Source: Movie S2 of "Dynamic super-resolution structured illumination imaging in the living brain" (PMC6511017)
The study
The authors adapt structured illumination microscopy (SIM), a super-resolution method that builds each image from several widefield images taken under shifted stripe patterns, to the brains of live mice and zebrafish larvae. They use adaptive optics against tissue aberrations and adjust acquisition and reconstruction for brain motion.

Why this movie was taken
It is the functional imaging test, in the mouse brain in vivo. Neurons express the calcium indicator GCaMP6 (green, brighter when calcium rises), and bicuculline was injected with the aim of evoking activity. The field holds a dendrite and its spine; the frames do not label which is which. Left: deconvolved widefield (dWF); right: SIM of the same field. The printed clock runs from 0.000 to 3.564 s over 298 frames, about 12 ms per frame. The paper gives the SIM rate as 9.3 frames per second, so neighbouring frames probably share raw images (our inference). Scale bar 2 µm.

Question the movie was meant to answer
How does GCaMP6 fluorescence in the dendrite and spine behave over time, and how does it appear in SIM compared with widefield?

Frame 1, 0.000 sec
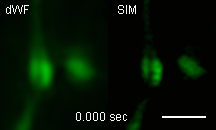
These are parts of a neuron in the living mouse brain: a dendrite, which gathers synaptic input, and a spine, the small protrusion that usually receives one excitatory synapse. In such neurons, glutamate can open NMDA receptors in the spine head, letting calcium in locally, while dendritic or back-propagating spikes open voltage-gated channels and raise calcium across dendrite and spines together. The thin spine neck can keep the two compartments partly separate. Bicuculline blocks GABA-A receptors, lifting inhibition so that network bursts become likelier. GCaMP6 would report the resulting calcium as a brightening, with a rise over tens to hundreds of milliseconds and a slower decay.

At the start, the indicator fills a thin process with a swelling about 1.4 µm long, and a separate body about 1.2 µm long beside it. The separate body is plausibly a spine head with its neck too thin, dim or out of focus to see, but no connection is visible. SIM sharpens a dark cleft in the swelling that widefield only hints at; it could be an organelle excluding cytosolic GCaMP6, or a gap between two adjoining structures. The swelling is brightest, but thicker cytoplasm holds more indicator, so one frame cannot establish whether calcium is at rest or elevated.

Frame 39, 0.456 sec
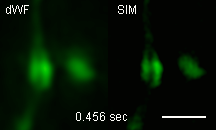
The neuron shows no clear calcium event for most of this half second; the swelling and the separate body hold nearly steady GCaMP6 fluorescence, so a network burst under bicuculline has not visibly reached them. Only at the end does the swelling brighten modestly, most along the side facing the separate body, while that body stays about as bright as before. If this continues, it could be the foot of a calcium rise starting in the swelling, perhaps through locally opened channels. But a single late, small increase could also be noise or a slight focus shift from brain motion, so the source is open.

The cleft persists throughout, making it a stable feature rather than reconstruction noise. In SIM its two flanks now draw together where they meet the thin process, which favours cytoplasm wrapped around an excluded organelle, possibly a mitochondrion, over two separate structures. The finer SIM mottling changes too quickly to be trusted as remodelling.

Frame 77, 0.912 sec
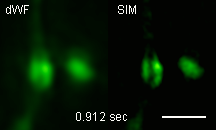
The two compartments change partly out of step, so this is not simply the shared calcium rise expected from a dendritic or back-propagating spike. The swelling's late brightening continues, peaks near 0.61 s in the flank facing the separate body, falls halfway back by about 0.68 s and is mostly gone by 0.78 s. The separate body starts to gain near 0.5 s, first at its end nearest the swelling and before the swelling peaks. It then keeps climbing, along its whole length, until about 0.84 s while the swelling falls, and holds most of its gain to the end.

Overlapping onsets with different peaks could mean a common input followed by further entry in the body, perhaps through its own synaptic NMDA receptors. Direct spread cannot be judged because no neck is visible, and a spine neck normally slows calcium exchange (PMC4019874). The swelling's fall, half gone in under 0.1 s, is faster than GCaMP6f usually decays in dendrites (PMC5138832). The body also grows more compact while the thin process is dim in SIM, as a slight focus shift could cause. The body's sustained gain is therefore the better candidate for real activity, though still modest.

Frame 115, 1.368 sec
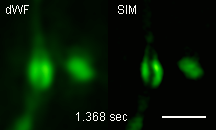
The swelling and the thin process below it brighten abruptly together near 1.27 s, the first rise here that looks broader than one spot. Before that, both gain slightly to about 0.97 s, while the separate body eases, and all have dimmed by about 1.16 to 1.21 s, a slow decline that could be calcium being pumped out and released from GCaMP6. Then both flanks of the swelling, the process below and its brighter continuation each gain roughly half within 0.1 s, reaching half their rise within about 25 ms of each other. That shared timing fits calcium entering through voltage-gated channels along the process, as a spike would cause, better than entry at one spot. The process above the swelling gains little, so the spread is not uniform.

The separate body is still dim at 1.30 s, and dips in SIM. It follows about 60 ms later, brightening by 1.37 s as the swelling starts to ease. A delayed, weaker response in a spine is possible. However, the out-of-focus haze rises at the same time as the swelling, so surrounding neurites may be active too, or a breathing-related focus shift may have changed the whole field. The cleft survives these swings, so it is probably structural, not a calcium pattern.

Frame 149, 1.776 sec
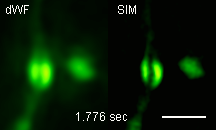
Calcium is probably rising in the swelling and in the thin process below it, while the separate body stays near its earlier level. After a brief gain at about 1.44 s and a partial dip of the facing flank by 1.57 s, the swelling's GCaMP6 signal climbs over about 0.2 s, a plausible pace for this indicator, and is still rising at the end. Both flanks gain, the one facing the body most, as expected if calcium spreads through one cytoplasm around an excluded organelle.

The process below brightens by about a third across the interval, much as the swelling does, so the two probably share this rise. Its signal stays confined to the process rather than spreading outward as blur from the swelling would. Entry through voltage-gated channels along this stretch fits better than a source in the swelling alone, though the process above shows no comparable gain and the movie cannot identify the channel. The body's lack of a clear delayed response weakens the repeating swelling-first order.

The body's steadiness argues against a large focus shift shared by the field. However, the cleft is also crisper in widefield, so a small shift bringing the swelling and lower process into better focus could contribute.

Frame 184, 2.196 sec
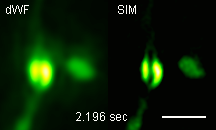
The swelling now undergoes its strongest GCaMP6 brightening so far, most likely a real calcium rise, in two steps of different extent. In the first, to about 1.87 s, the thin process below brightens with the swelling and reaches roughly three times its opening signal. Both then pause and ease slightly near 1.94 s. In the second, the swelling climbs steeply for about 0.2 s, nearly levelling by 2.196 s, while the process below fades somewhat but stays well above its opening level. Both flanks gain, the one facing the separate body most.

The first step therefore looks shared along the lower process, as voltage-gated entry would give, while the second is more confined to the swelling. Further local channel opening or store release could add it; the movie cannot tell. The separate body instead dims until about 1.93 to 1.99 s, then recovers to near its earlier level in widefield but less in SIM. If it is a connected spine, its calcium is not following the swelling's. A focus shift could contribute to these opposite changes, but the swelling's nearly constant outline makes it a weaker sole explanation.

SIM keeps the cleft dark while widefield blur partly fills it, and the cleft's tapering upper end supports an elongated excluded organelle.

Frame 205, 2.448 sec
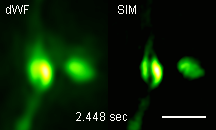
The swelling's calcium rise levels off and begins to wane unevenly, while the separate body now brightens. In SIM the flank facing away from the body dims from the start of the interval; in widefield it holds until about 2.33 s and then falls. The facing flank peaks at about 2.33 s and then eases only slightly. The body starts gaining near 2.3 s and is still rising at 2.448 s, most at its end nearest the swelling. That gradient appears in widefield too, but SIM's curled pattern there may not be real structure. The process below stays bright but gains nothing sustained as the body rises.

This revives the swelling-first order I had weakened. Separate, later calcium entry into the body, perhaps through its own synapse, is plausible; no connecting neck appears.

The diverging flanks are harder to explain. Calcium should even out across one submicron cytoplasm within tens of milliseconds, so I leaned too heavily on a single shared compartment. Two adjoining structures, or a tilt or focus shift, now deserve more weight. A shift could also explain the brighter taper above the swelling and part of the body's gain.

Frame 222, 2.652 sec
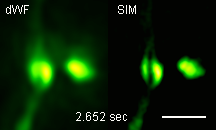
The separate body now undergoes its own calcium rise, its strongest so far, while the swelling's calcium subsides. The body's GCaMP6 signal climbs for the whole interval, about 0.3 s from its start near 2.33 s, and has not clearly peaked. The gain begins at the end nearest the swelling and extends into the middle, although SIM's changing internal lobes are not reliable enough to trace a calcium wave. Widefield shows the same gain. The body's core gains more than the glow around it and its bright outline tightens, so some refocusing is possible. But the total light from body and glow together rises by about a quarter, whereas refocusing should mostly redistribute it, so calcium entry is the better main explanation. Synaptic NMDA receptors are a plausible route if this is a spine head, but the movie cannot identify the channel.

Both flanks of the swelling now dim together, at a gradual pace compatible with calcium clearance and GCaMP6 decay. That shared decline restores some weight to one cytoplasm around an organelle, though two adjoining structures remain possible. The thin process below remains elevated but does not rise with the body, arguing that a dendrite-wide spike is not driving this gain.

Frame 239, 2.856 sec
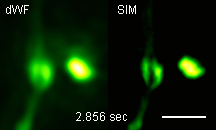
The separate body's calcium is still rising while the swelling's keeps falling, so the two compartments are now clearly out of step. The body's GCaMP6 signal gains only slowly until about 2.78 s, then climbs steeply to its brightest level so far. The rise has lasted about 0.5 s, and this late steepening suggests renewed or repeated entry, perhaps several synaptic inputs through NMDA receptors if this is a spine head. In SIM the separate lobes give way to one bright band along the body, so they were probably reconstruction artefacts rather than calcium hotspots.

Both flanks of the swelling dim steadily and become more alike in brightness, consistent with calcium clearance and GCaMP6 decay after its earlier rise. The cleft persists as this signal fades, further evidence that it is structural. The thin process below again does not rise with the body, and it too has begun to fade.

The body's latest gain is concentrated in its core, so a tilt or focus shift could contribute. The total light from body and glow nonetheless rises by nearly a fifth, so added calcium remains the better main explanation.

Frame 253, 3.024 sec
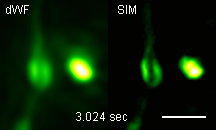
The separate body's calcium rise reaches its peak and levels off. Its GCaMP6 signal climbs to about 2.95 s, roughly 0.6 s after the rise began, then eases slightly by 3.02 s as calcium entry probably slows and clearance catches up. The near end fades first, leaving the far end brightest, and widefield shows a smaller shift the same way. Calcium should even out across about a micron within milliseconds, so this is more likely tilt or refocusing than a travelling wave.

The swelling's facing flank dims until about 2.92 s and then nearly holds, as expected late in calcium clearance, but the other flank stays bright and becomes the stronger. The process below loses about two fifths of its signal, ending close to its opening level, so it probably shares the swelling's clearance. But the taper above sharpens at the same time, so a tilt or focus shift probably contributes to the flank reversal and to part of that loss. SIM now shows the flanks joined by a rounded lower rim and converging above, which strengthens the case for one cytoplasm around an excluded organelle over two adjoining structures.

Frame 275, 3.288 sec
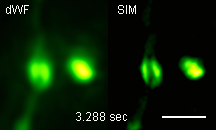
The separate body is clearing its calcium, while a new rise may begin in the swelling. The body's GCaMP6 signal falls in steps, quickly to about 3.08 s, then hardly at all until about 3.2 s, then down again, in both widefield and SIM. It is still bright about 0.3 s after its peak and does not widen, so calcium extrusion and release from the indicator suit it better than sudden defocus. The plateau could mean that some calcium is still entering, or that a small focus change offsets the decay.

The swelling stays near its low level until about 3.20 s, then brightens in both flanks by 3.29 s. The facing flank gains most and catches up with the other. The process below and its continuation gain over the same 0.1 s, as they did near 1.27 s, so a small shared calcium entry along this neurite is possible, but it is too recent to be sure.

The taper above the swelling fades as the process below regains signal, reversing the earlier change, so a returning tilt or focus shift probably contributes. SIM also loses much of the rounded lower rim, so that rim depends on focus and supports a single cytoplasm less firmly than I suggested.

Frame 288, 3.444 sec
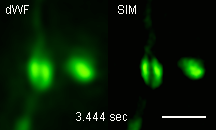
The separate body keeps clearing its calcium, now faster, while the swelling's suspected new rise ends early. The body's GCaMP6 signal drops most between about 3.31 and 3.40 s, then changes little. Widefield and SIM agree, so calcium extrusion and release from the indicator are the likely main cause. The near end is dimmest in SIM, and widefield shows a soft glow there around a smaller bright core, so some defocus may add to the loss.

The swelling peaks near 3.30 s, eases by about a tenth within 0.06 s and then nearly holds. So short and small a gain is weak evidence for a new calcium rise. Its facing flank keeps easing while the other recovers slightly, evening the two out. As this happens, the process below fades and the taper above sharpens into a strand, as it did near 3.02 s, so a recurring tilt or focus shift probably explains much of the rebalancing. The flanks again converge into that strand around a persistent cleft, compatible with cytoplasm around an organelle, though two adjoining structures remain possible.

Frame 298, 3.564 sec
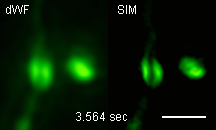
The swelling's calcium signal declines again while the separate body's clearance stalls, so the movie ends with the two compartments still out of step. Both flanks of the swelling dim over about 0.1 s in widefield and SIM. That could be calcium leaving GCaMP6 after a brief, small rise, but the strand above also fades in SIM and the process below regains some signal, again pointing to a focus or tilt change.

The body stays bright in widefield and its core broadens slightly by the end, with some recovery at its near end. This is too small and late to call renewed calcium entry.

SIM briefly stripes the body near 3.48 and 3.53 s and partly bridges the cleft at the second time. Widefield shows only a faint flicker and no stripes, so these are probably motion-related reconstruction errors, and the cleft returns intact.

Over the whole movie, no burst raised every part of the neuron equally. The swelling and the process below it rose together near 1.27 s and stayed elevated until about 2.9 s, so activity along that neurite is the best candidate for a shared event. The swelling's extra rise near 2.2 s and the body's near 2.9 s are better candidates for local activity. Without a pre-injection record, none can be attributed to bicuculline.

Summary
Calcium entering a neuron binds GCaMP6 and makes it brighter; pumps then clear the calcium and the signal falls. Synaptic NMDA receptors can raise calcium locally in a spine, whereas dendritic spikes open voltage-gated channels more widely. Here, a swelling on a thin process and a separate body beside it behaved differently. Until about 1.2 s both showed only modest fluctuations, some perhaps due to focus. Near 1.27 s the swelling and the process below it brightened together by about half within 0.1 s, and the body followed weakly about 60 ms later. The swelling and lower process rose together again to about 1.87 s. The swelling alone then climbed to about 2.2 s, stayed high to about 2.33 s, and faded through 2.9 s. The lower process stayed two to three times its opening level until about 2.8 s and lost most of that gain by 3.0 s. The body's main rise began near 2.33 s, peaked near 2.95 s and fell in steps, ending about twice as bright as it began. Calcium entry along the swelling's neurite, with extra local entry in the swelling and later separate entry in the body, is the best explanation. Its channels or stores are unknown, and tilt or focus shifts probably contributed, especially to the smaller changes.

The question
The movie answers partly. GCaMP6 fluorescence rises in both compartments, but out of step: the swelling leads at 2.448 s, and the body dominates at 3.024 s and remains elevated at 3.564 s. The total light from the body and its glow nearly doubles between 2.33 and 2.95 s, which refocusing alone should not do. Widefield and SIM agree on these large changes. SIM resolves the swelling's cleft and flanks more sharply and suppresses the glow, as at 1.368 and 3.024 s, but its fine mottling and brief stripes are unreliable. The frames cannot establish which structure is dendrite or spine, since no neck is visible. Without a pre-injection record or independent motion measure, they cannot show that bicuculline caused the rises, or how much focus contributed.

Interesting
First, the swelling's cleft persists through bright and dim periods, so it is probably structural: perhaps a mitochondrion excluding cytosolic GCaMP6, or a gap between two adjoining structures. I am moderately confident that it is structural, less so that it is an organelle. A mitochondrial label or correlative electron microscopy would test this.

Second, the process below follows the swelling through most of the movie, but the body does not, and the body's large rise begins as the swelling's wanes. This could mean chemically separate compartments, delayed synaptic drive, or unconnected neurites. I am fairly confident of the order here, but it occurred clearly only once. The process above stays nearly flat and out-of-focus haze rises with the swelling, so depth changes or activity in nearby neurites may also contribute. Longer recordings with a calcium-insensitive label, volumetric tracing and NMDA receptor block would help.

Third, the flank facing the body leads at 2.448 s, but the opposite flank is stronger at 3.024 s. Calcium should even out quickly within one cytoplasm, so this suggests tilt or two structures; confidence is low. A calcium-insensitive label imaged in rapid focal stacks could separate these.

